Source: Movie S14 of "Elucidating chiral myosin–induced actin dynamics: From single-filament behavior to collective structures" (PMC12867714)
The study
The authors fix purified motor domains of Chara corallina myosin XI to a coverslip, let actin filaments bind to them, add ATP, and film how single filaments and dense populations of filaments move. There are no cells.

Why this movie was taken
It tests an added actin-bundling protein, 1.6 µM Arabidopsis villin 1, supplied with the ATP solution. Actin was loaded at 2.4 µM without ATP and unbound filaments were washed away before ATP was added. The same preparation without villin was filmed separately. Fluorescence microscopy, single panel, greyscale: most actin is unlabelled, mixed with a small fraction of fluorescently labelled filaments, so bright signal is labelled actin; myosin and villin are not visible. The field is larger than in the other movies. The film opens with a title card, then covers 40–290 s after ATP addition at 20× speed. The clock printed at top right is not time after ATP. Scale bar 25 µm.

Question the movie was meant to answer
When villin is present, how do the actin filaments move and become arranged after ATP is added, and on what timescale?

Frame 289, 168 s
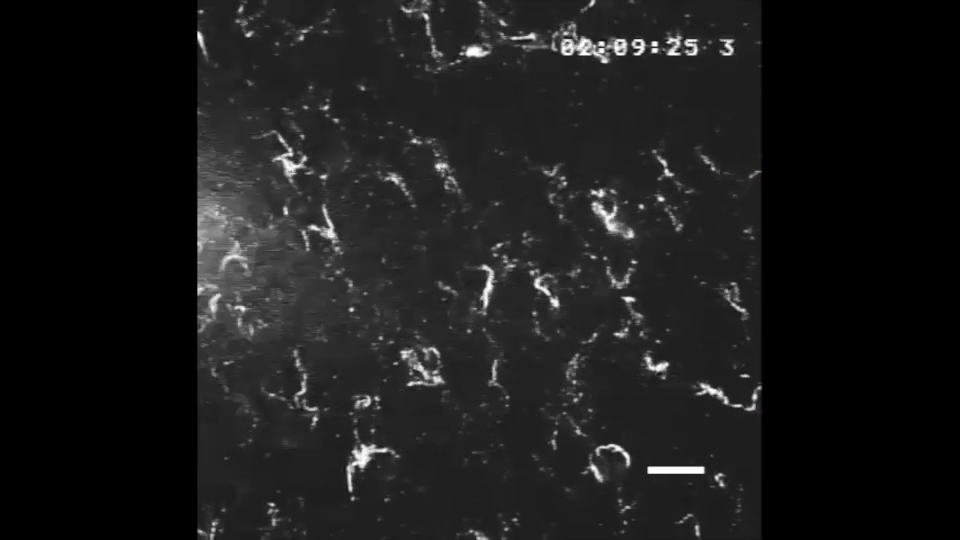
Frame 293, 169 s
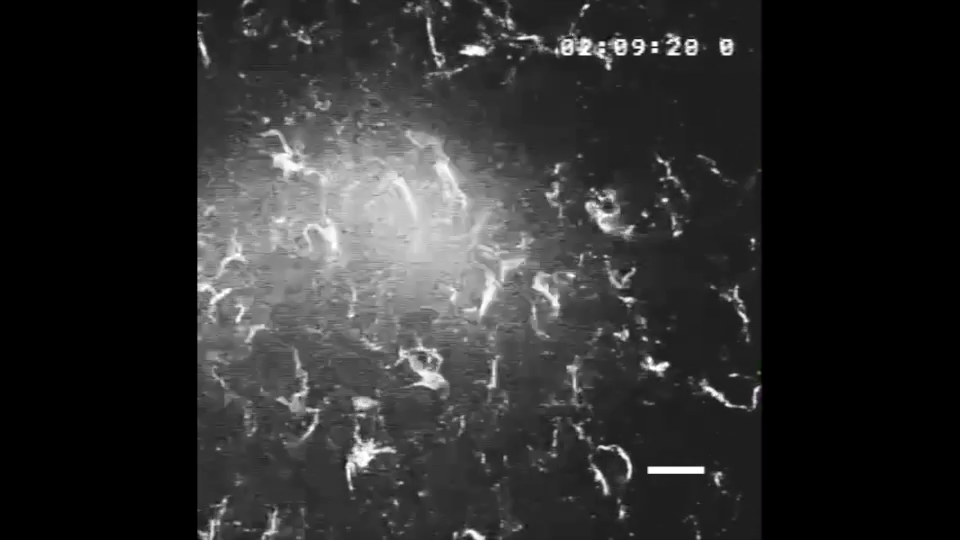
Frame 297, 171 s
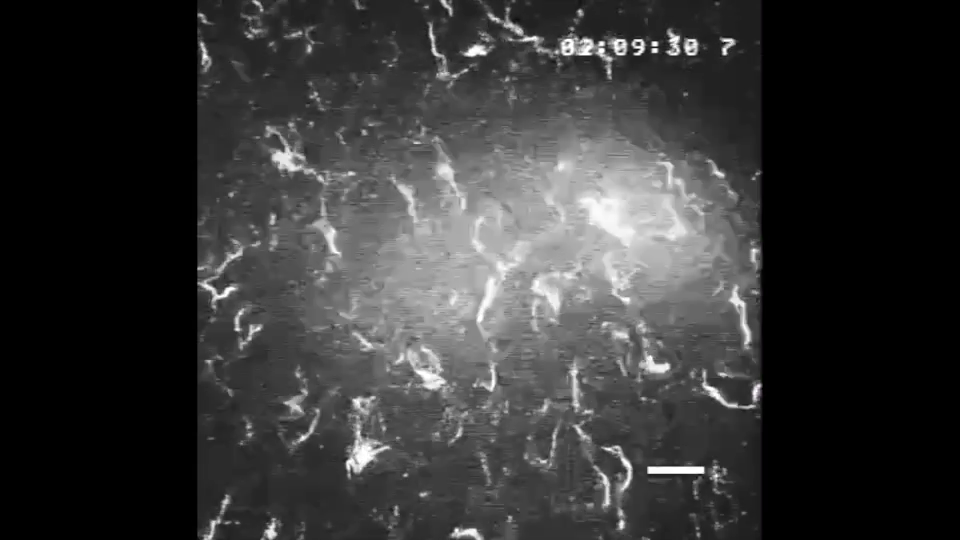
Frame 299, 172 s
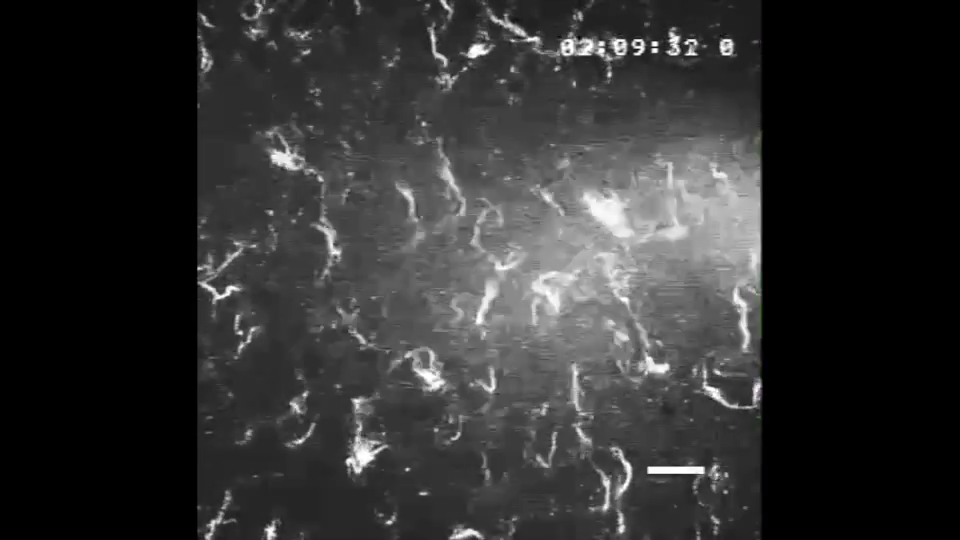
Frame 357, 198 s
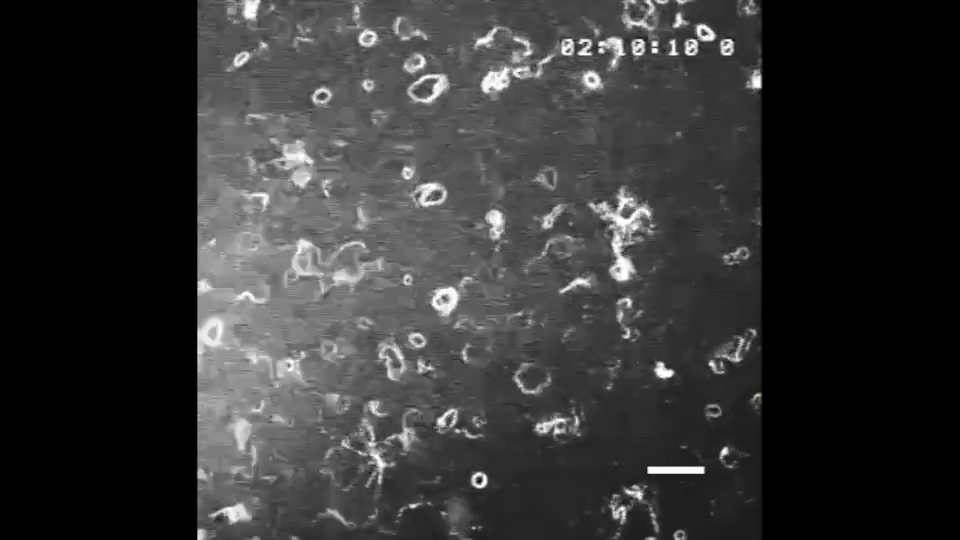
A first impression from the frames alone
An early ring collapses into a star of radial arms, which later loosens into loops. Seen: the hooked string that closes at about 161 s label becomes a compact knot with tails by 168 s. The knot stays at nearly the same place, spreads into a star with several radial arms by 190–206 s, then loosens into arms and loops by 211–219 s. The notes describe these stages separately; the contact sheets suggest one lineage. Inference: a failed ring can turn into an aster-like body and then feed later loops, so clumps and rings would be interconvertible states. Opposed polarity in the early loop could explain the collapse, and sorting of polarity into outward arms could explain the later release.

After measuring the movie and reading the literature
An early actin loop jams, then loosens
In one event in a layer of gliding actin with a bundling protein, an early loop ran head-on into its own trailing bundle, packed into a knot, and then spread into arms that mixed with passing bundles.

What could not be tested comes first: filament polarity is unmarked, the second example's flow was not measured, and no movie examined repeats the sequence. The claim is therefore one measured event, with a second seen by eye.

Actin filaments pushed by this plant myosin curve clockwise and, with villin, end as small clockwise rings. The first reader asked whether one early loop became a star and then loops again. The loop-to-knot-to-star part is one continuous lineage; the return to loops is shared with other bundles.

A string in the lower left hooks round from frame 243 and closes into a loop about 11-12 µm wide inside by frames 267-273, roughly 100 s after ATP. Over the next 15 frames the loop and its tail shorten while a knot brightens where they touch. Before haze enters, the knot gains about 60% in signal with local and whole-field totals nearly flat, so filaments are moving in. Tail speckles travel toward the knot at about +2.5 px per frame and those along the loop's top at about -2.5: two parts of one string meet head-on.

After about frame 300 the south, south-west and south-east arms extend at 0.6-0.7 px per frame. The west side moves inward in the same window and the north arm is mixed. This is not a clean aster with sorted outward arms; it is a jam that bundles both enter and leave. A speckled trail runs along the bottom and up the west, but its clearest part begins well away from the star, and small rings near the departing bundles were linked by eye only.

The loop turns counter-clockwise, while 0 of 30 late rings do. That invites the idea that wrong-way loops fail. My counts do not support it as a rule. Of 43 loop tracks, 31 were clockwise, 3 counter-clockwise and 9 unclear; 24 of the 31 clockwise tracks were as short as the 3, and only one of the 3 is convincing. The second loop that knotted scored clockwise, and one large clump was already a dense string with no earlier loop seen. A sticky surface spot also remains possible.

Sampled S7 and S17 show no such sequence; neither is a clean test.

Fig. 4 shows the object unmarked. The text reports vanishing immature rings and repelled opposite filaments, both without villin, but I found no knot or star described. The nearest paper opened, PMC9095588, reports actin streams in vesicles that loop, turn either way and jam. What is left as new is one loop jamming on its own tail and loosening. The test is to follow many loops from closure, scoring direction and fate independently.

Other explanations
1. Star assembled from unrelated bundles after the loop left: mostly excluded for the knot, which is continuous with the loop and grows while the local total stays nearly flat. Partly true for the star, joined by a northern column of strings and a south-western arc. 0.15 as the main account of the knot-star lineage.
2. Polarity sorting into an aster with outward arms (the first reader's idea): S, SW and SE arms grow outward just after the jam, but W is inward, N is mixed (speckle paths give both -1.0 and +1.0 px/frame) and SW is inward again at frames 360-375 (-0.64, coherence 0.19). Not supported as a clean aster. 0.1.
3. Surface snag (dead motors or debris): would explain the nearly fixed core and is untested. Head-on flows exist without it. 0.25 as a contributor.
4. Haze, saturation or compression making a false knot: the knot forms in frames 274-288, before the haze, with at most 0.3% saturated pixels. 0.02.
5. Contraction by crosslinker: the parts slide in at about 2-3 px/frame, comparable with the late rings' motion by eye in the kymographs, so gliding is enough. 0.05.

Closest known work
PMC9095588 (opened, keyword passages) is the nearest: actin gliding inside vesicles. Streams loop into vortices of either handedness, streams of opposite polarity fail to merge, and filaments impede each other in jammed states. Same: polar streams, looping and jamming by opposed motion. Different: spherical membrane, HMM, no bundler. Left as new: one loop seen to jam on its own tail, become a knot, then loosen, on a flat surface with villin.
PMC12867714 (source, opened): opposite-direction single filaments are repelled by mature rings and some immature rings vanish; no knot or star described.
PMC3388086 (abstract only): actin/fascin bundles that rearrange and contract; networks, not gliding loops.
PMC6171965 (abstract only): simulated actin asters that assemble and disassemble.
PMC5316839 (abstract only): vortex-to-star-to-aster transitions in HeLa cells, mainly Arp2/3-driven.

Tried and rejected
The first automatic loop tracker missed the early loop and was rerun at several thresholds until it found this visible case; choosing thresholds this way means its counts are exploratory. Track length as a measure of fate was rejected: the tracker drops rings, and 24 of 31 clockwise tracks are as short as the counter-clockwise ones. Whole-knot brightness after frame 289 was rejected because of haze. Radial kymographs after frame 345 were mostly incoherent, so hand-drawn paths were used, which can favour the expected route. Handedness as a sufficient or necessary cause was rejected because of the clockwise loop that also knotted. S7 is too densely labelled to follow single strings; the S17 fields sampled show folded large rings and compact clumps but no loop-to-star sequence. The paper's single-filament speed was not retrieved.

